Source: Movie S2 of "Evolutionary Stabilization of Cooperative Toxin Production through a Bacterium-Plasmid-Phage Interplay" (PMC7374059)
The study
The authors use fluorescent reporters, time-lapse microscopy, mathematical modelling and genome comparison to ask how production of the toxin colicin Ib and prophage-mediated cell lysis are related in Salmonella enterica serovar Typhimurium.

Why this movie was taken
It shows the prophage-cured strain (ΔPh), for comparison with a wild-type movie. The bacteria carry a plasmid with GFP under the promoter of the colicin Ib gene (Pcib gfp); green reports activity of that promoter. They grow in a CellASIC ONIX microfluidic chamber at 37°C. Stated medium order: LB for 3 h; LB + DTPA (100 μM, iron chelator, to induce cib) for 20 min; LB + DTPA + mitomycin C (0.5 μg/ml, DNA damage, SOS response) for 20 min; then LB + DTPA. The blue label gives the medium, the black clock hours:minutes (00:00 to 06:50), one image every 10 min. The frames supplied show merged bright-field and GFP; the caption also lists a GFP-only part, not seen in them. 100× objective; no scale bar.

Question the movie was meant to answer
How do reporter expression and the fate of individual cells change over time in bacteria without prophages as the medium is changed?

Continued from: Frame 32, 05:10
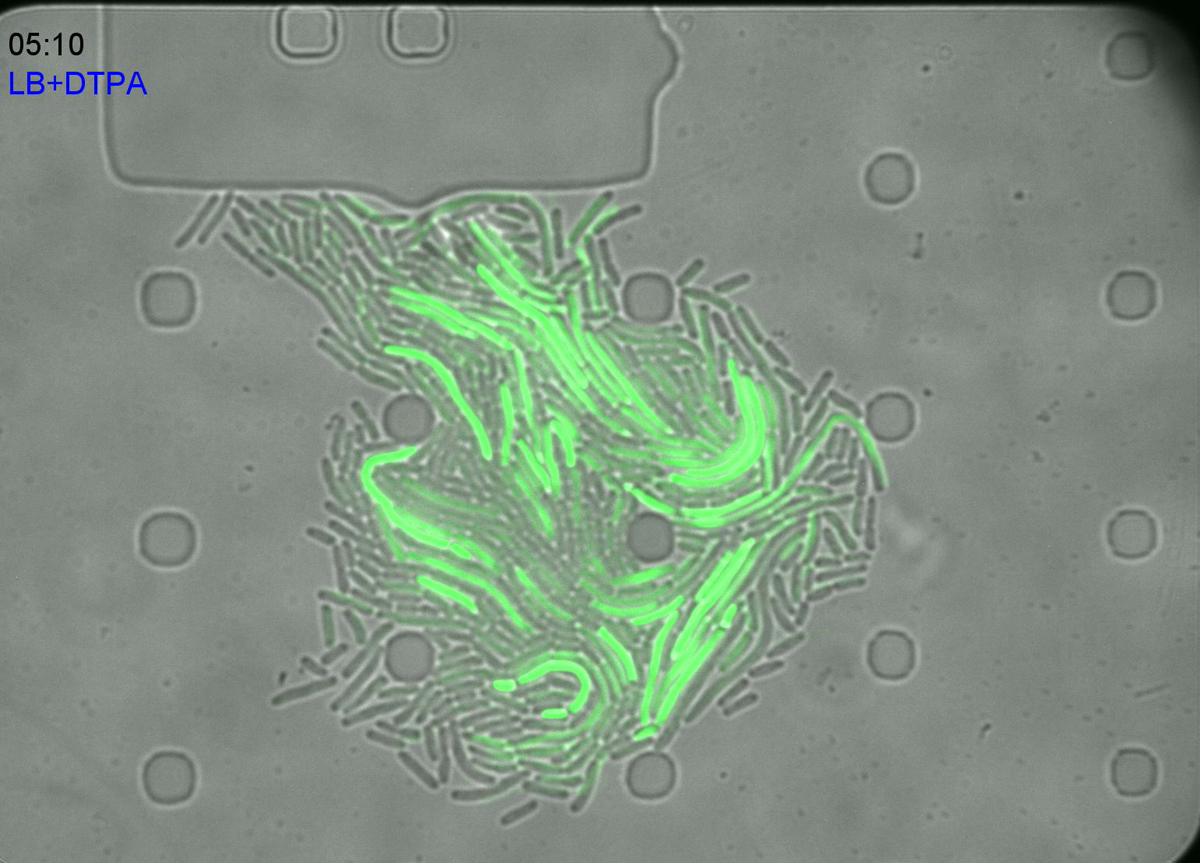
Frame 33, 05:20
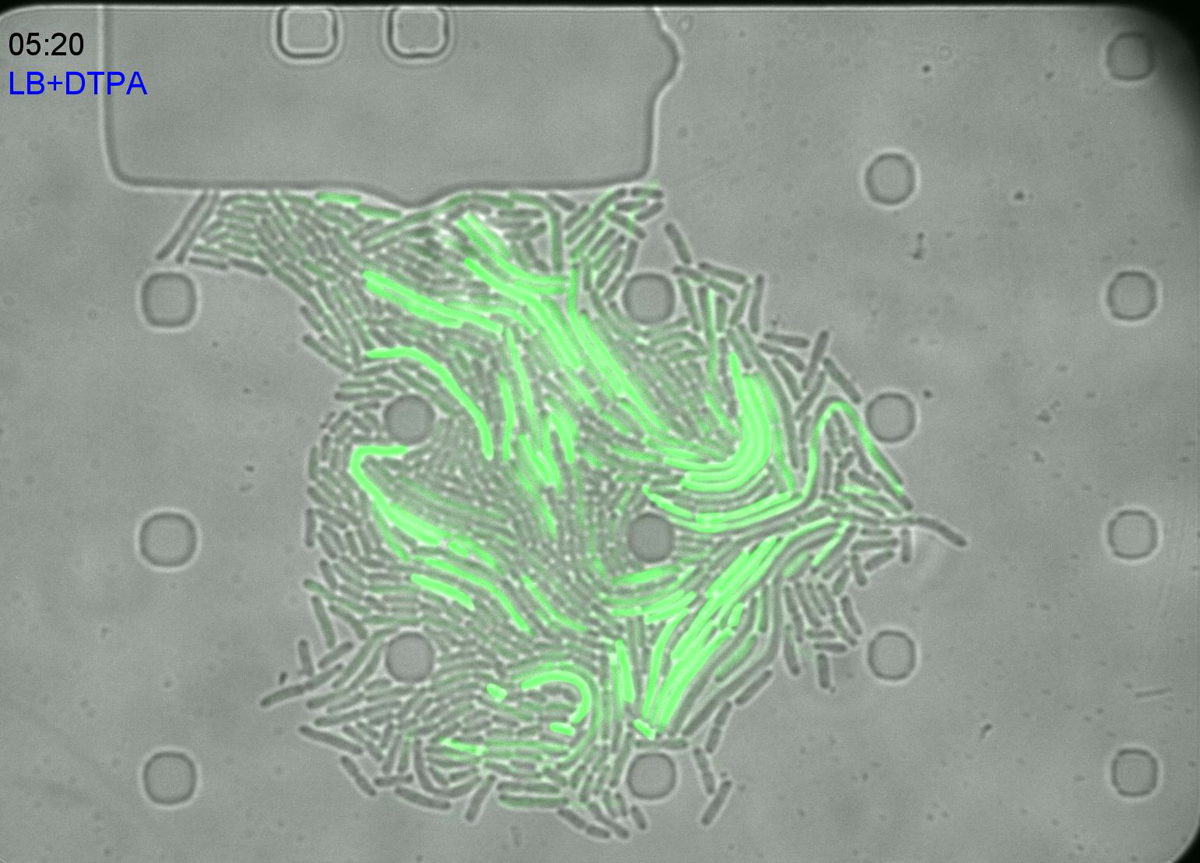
The two populations are moving further apart: strong responders stay filamentous and bright, while weak responders in the packed centre keep losing GFP. Signal there has fallen by about a quarter in ten minutes and is now less than half its level at 04:30. Rods in the upper-left file, which were already faint, hold roughly steady over the same interval, which argues against a simple exposure change. The central rods are probably diluting old GFP by growth faster than they replace it; their halving time of about 40 minutes is close to a cell doubling. With DTPA still present, Fur should remain relieved, so a likely reason is that LexA is rebuilding as their DNA is repaired. The brightest filaments saturate the image, so their own trend cannot be read.

The polar budding seen at 05:10 is confirmed. The short bright cell off one end of the hooked filament has turned and moved away, leaving a clear gap, so it is a separate cell. Most of the parent remains undivided, as do the curved bundle and the filament by the right-hand post, whose bend is sharper and far end farther out.

Bright cells remain intact, with no visible lysis.

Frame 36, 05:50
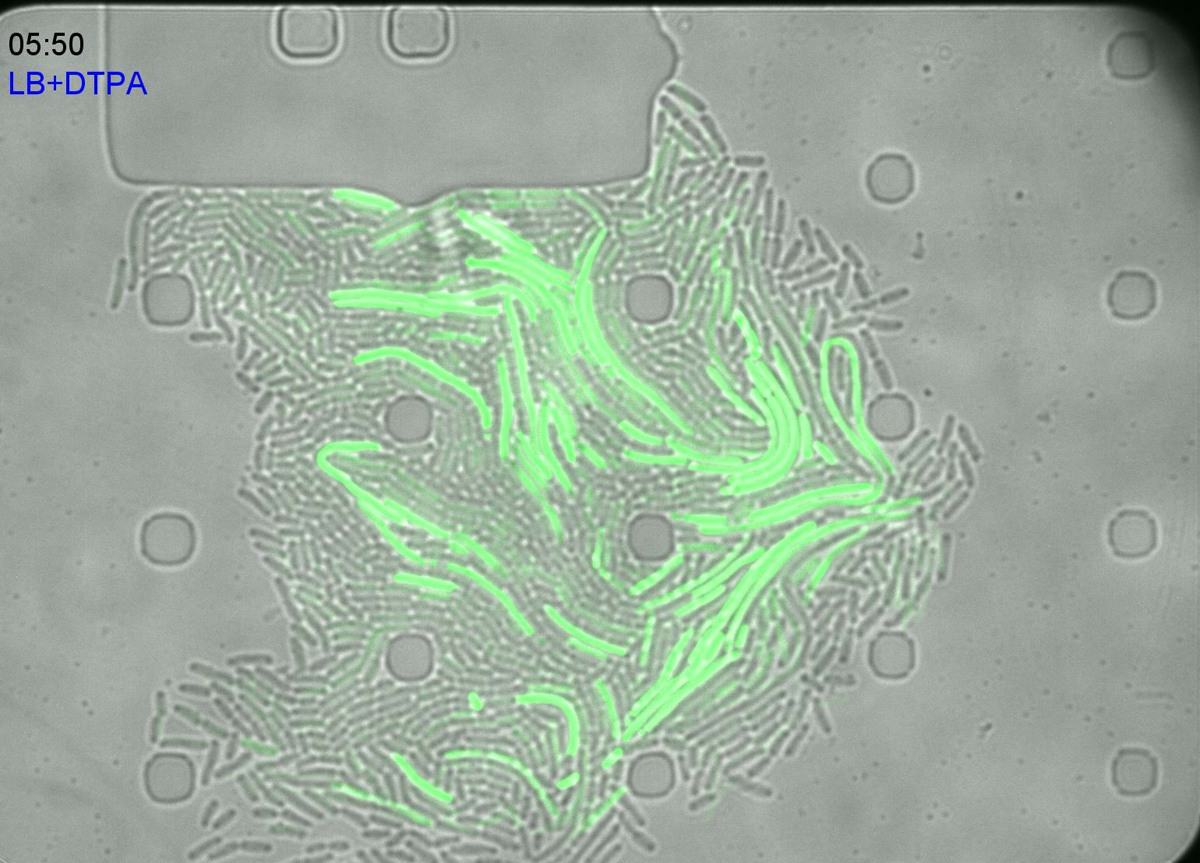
More strong responders now show septation, while others keep elongating as filaments. Along the outer side of the curved bundle, a bright filament has resolved since 05:20 into short segments that then moved apart, and by 05:50 bright cells beside the central post also show gaps or constrictions along their length. Septation is therefore no longer confined to filament tips, probably because SulA is decaying as LexA re-forms, so FtsZ can assemble again. The new pieces stay bright because they inherit stable GFP, so their brightness need not mean the promoter is still on.

Septation is not the same as recovery, however. The short cells shed by the hooked filament have not lengthened since 05:20, while ordinary rods around them multiply. They may lack an intact chromosome, though no DNA marker shows this.

The filament by the right-hand post shows no clear septum. Its arch has closed into a narrow loop, probably as elongation and pressure from dividing neighbours bend it, which suggests its envelope remains sound.

Dim, short rods account for most of the colony's spread, now past the lower edge of view, and those in the centre keep fading, consistent with dilution. No cell visibly bursts or abruptly loses GFP: strong expression remains compatible with survival here.

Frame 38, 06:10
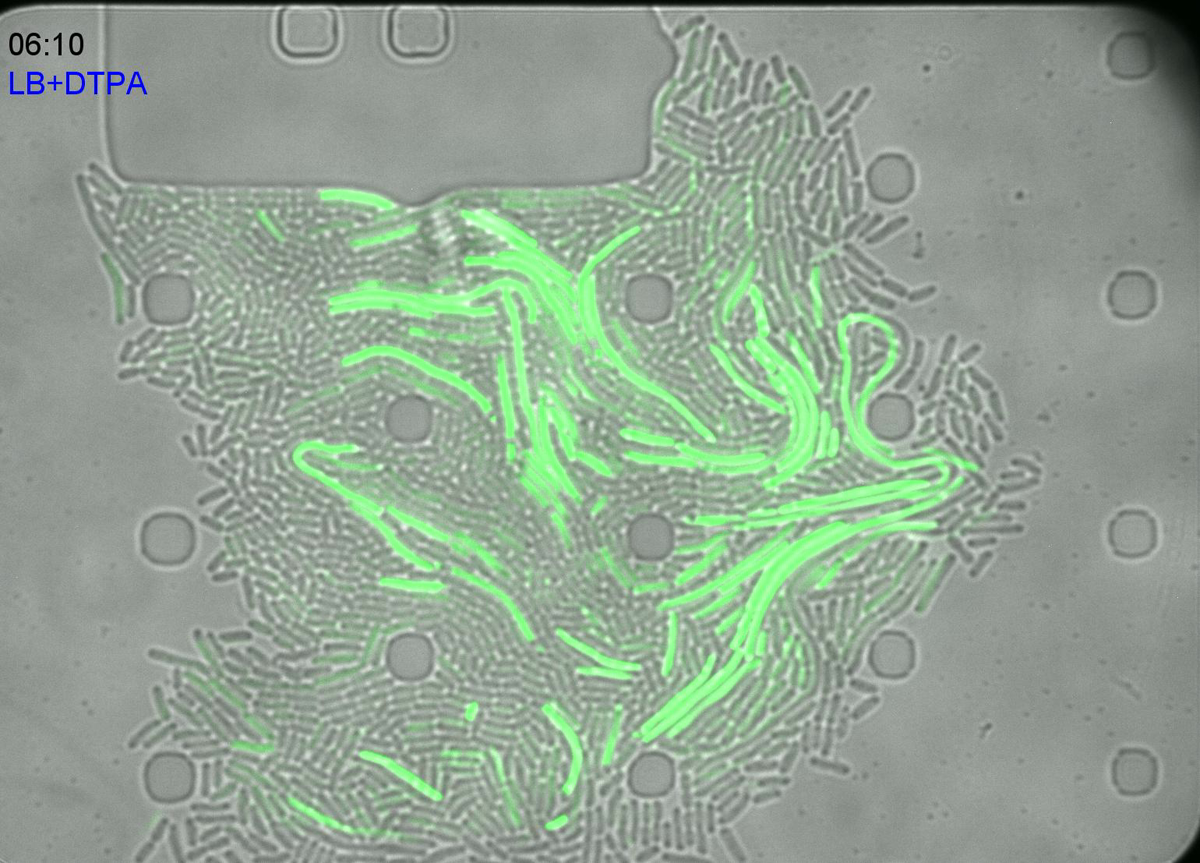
The strong responders now differ in growth as well as in division, about two and a half hours after mitomycin C was due to be removed. The filament by the right-hand post keeps growing without a clear septum: its loop has widened again and its lower part now bends around the post toward a hairpin at the colony's tip. The narrowing at 05:50 was therefore a passing effect of crowding, not progressive closure. It may continue into the adjacent bundle as one very long cell, though touching ends would look alike. Persistent SulA could sustain this, but failed chromosome segregation is another possibility.

In the colony's interior and on its left flank, by contrast, several bright filaments have stopped elongating: those whose two ends can be followed have kept their length since 05:30 to 05:50. The short cells shed by the hooked filament have not grown either. Crowding or poorer nutrient supply inside the colony could explain stalled filaments, and lasting DNA damage could too.

Elsewhere division proceeds. Short bright cells lie side by side next to the curved bundle, and the dimmer long arc in the lower colony has given way to shorter, fainter pieces, as expected if SOS is subsiding and growth dilutes inherited GFP.

Weak responders spread further along nearly every free edge. I see no lysis.

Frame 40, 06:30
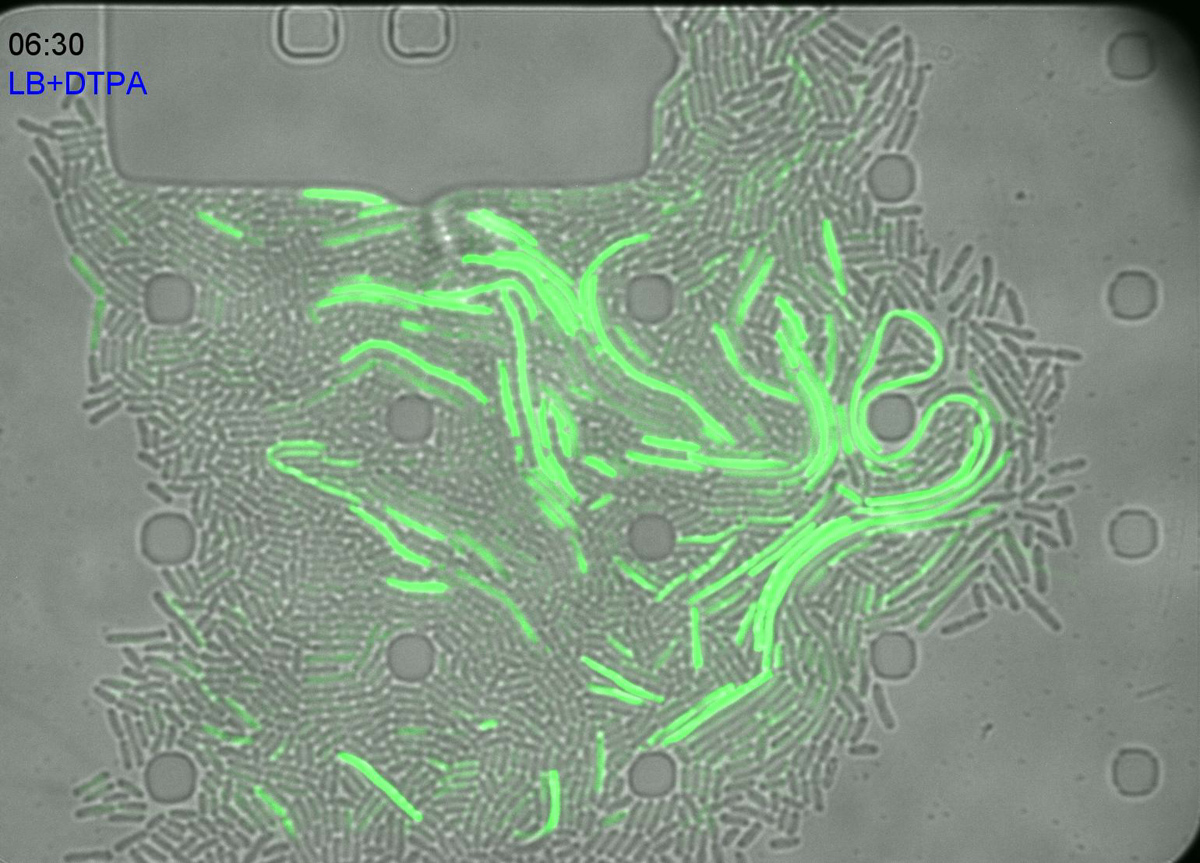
The strong responders remain split between continued filament growth, delayed division and stalled growth. The filament by the right-hand post elongates faster than the packed colony can make room, so it buckles. Its tight hairpin opens by 06:20 into a broad arch, and by 06:30 the cell bends around the post in an S, with its upper loop still intact. It shows no clear septum, so wall synthesis continues while division stays blocked; whether one cell continues through the arch into the bundle is still unresolved.

By 06:30 a short bright cell has turned away from the inner end of that bundle, another likely polar bud. On the left flank, the bent filament beside the post is fainter, and the gap between it and the bright cell below it has opened. The two already overlapped as separate cells at 06:10, so this is mainly separation of existing cells. It has not clearly lengthened as it dims, so dilution by growth alone does not explain the loss; slow bleaching, turnover or focus may contribute, and nothing resembles a sudden burst.

Short, weakly fluorescent rods widen the left and right rims. I see no cell burst, even almost three hours after mitomycin C was due to be removed, so strong promoter activity has not caused visible lysis in this prophage-free strain.

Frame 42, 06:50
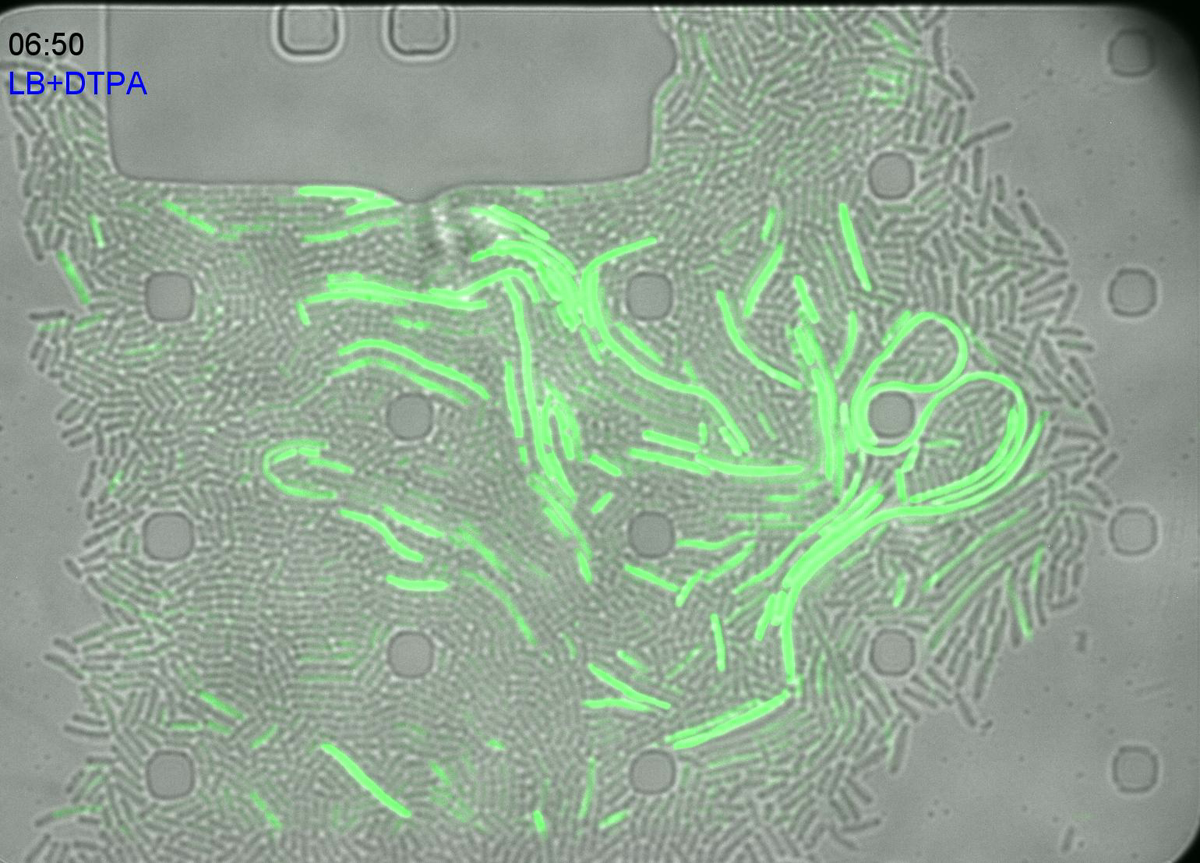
The strong responders end the movie with different fates. The filament around the right-hand post is still growing and has swung its lower arch outward into a full loop. Small, dim rods now pack the loop's interior, so their growth probably helps push it open, alongside the filament's own elongation. It still shows no clear septum. At the neighbouring bundle's inner end, the short bright cell of 06:30 has lengthened slightly and turned to meet a second short cell, which at 06:40 lay apart under the post filament. The pair therefore need not come from one bud.

Interior and left-flank filaments that can be followed have hardly changed length since 05:50, and some have faded while not elongating, so part of the late GFP loss is not dilution. The first bud of the hooked filament is still shorter than an ordinary rod and fainter, with no sign of growth.

Dim rods have spread further at the left and right rims. Bright cells near the lower edge slide past the limit of the GFP image rather than bursting.

About three hours after mitomycin C, I see no lysis. Strong *cib* promoter activity and filamentation are therefore compatible with physical survival without prophages, though not every strong responder resumed growth. Attributing lysis to prophages still needs the wild-type movie, and GFP cannot show whether any colicin has left these cells.

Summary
One *Salmonella* founder, without detectable GFP at 00:00, divided once by 00:50 and gave about 30 short rods by 02:50, with only faint, patchy reporter signal. From other work, Fur represses the *cib* promoter when iron is plentiful, and LexA does so until DNA damage triggers its cleavage (PMC4675545). DTPA alone brought little visible GFP within 20 minutes. Clear, widespread signal appeared at 03:40–03:50, after mitomycin C, although GFP maturation delays the readout.

From 04:20 the colony split. Some cells became bright filaments, probably because LexA cleavage released both *cib* and *sulA*, whose product blocks division. Most stayed shorter and dimmer and kept dividing; in the packed centre their GFP peaked around 04:10–04:30 and then halved about every 40 minutes until 05:50, probably by dilution. From 04:40–05:10 some filaments shed short bright cells at their ends, and from 05:30 others resolved into segments. The first shed cells did not grow, and several interior and left-flank filaments stopped elongating after about 05:30–05:50. The filament around the right-hand post kept growing and formed a large loop by 06:50. The colony kept spreading, but more slowly: its covered area doubled in about 50 minutes from 04:40 and then took over 80 minutes for the next near-doubling, partly because cells left view. No lysis was seen.

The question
The movie answers clearly at colony level and partly for individuals. Reporter expression is weak in LB (from 01:10), rises broadly after both stresses (03:40–03:50), then becomes strongly uneven (04:20–04:50). Strong expressers commonly filament. Those that can be followed stay intact: some keep elongating, some septate, and some stall and slowly fade. Weak expressers divide and come to dominate by number. I saw no lysis, so strong promoter activity was compatible with physical survival for about three hours after mitomycin C; whether every survivor can grow again is not shown. The brightest cells saturate the image, so their own rise and fall cannot be read. Crowding, ten-minute intervals and cells leaving view could hide rare deaths. Prophage dependence needs the wild-type movie, and this reporter cannot show colicin release.

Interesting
First, nearly clonal siblings diverge in expression and length, and the two traits are only loosely linked: some long rim cells are dim and some short cells bright (04:40–04:50). Damage, repair or plasmid copy number may vary. I am confident of the divergence, not its cause. A second-colour SOS reporter, a plasmid copy-number marker and lineage tracking would test it.

Second, budding from filament ends may not mean recovery. Short cells shed by the hooked filament (04:40–05:10) were about half the length of ordinary rods and did not lengthen afterwards (one followed to 06:10, one to 06:50), while rods around them multiplied. They may carry little or no DNA, as cells shed under replication arrest can (PMC7376268). I am confident that they did not grow; the DNA explanation is a guess. Labelled nucleoids and FtsZ, plus tracking of each bud, would test it.

Third, faint GFP appears before either stress (from 01:10, more credible by 02:50), and some later bright cells lie near that early group. Inherited promoter state or stable GFP could prime descendants. My confidence is low. GFP-only lineage tracing across many colonies, with a short-lived reporter and a promoterless control, would test it.

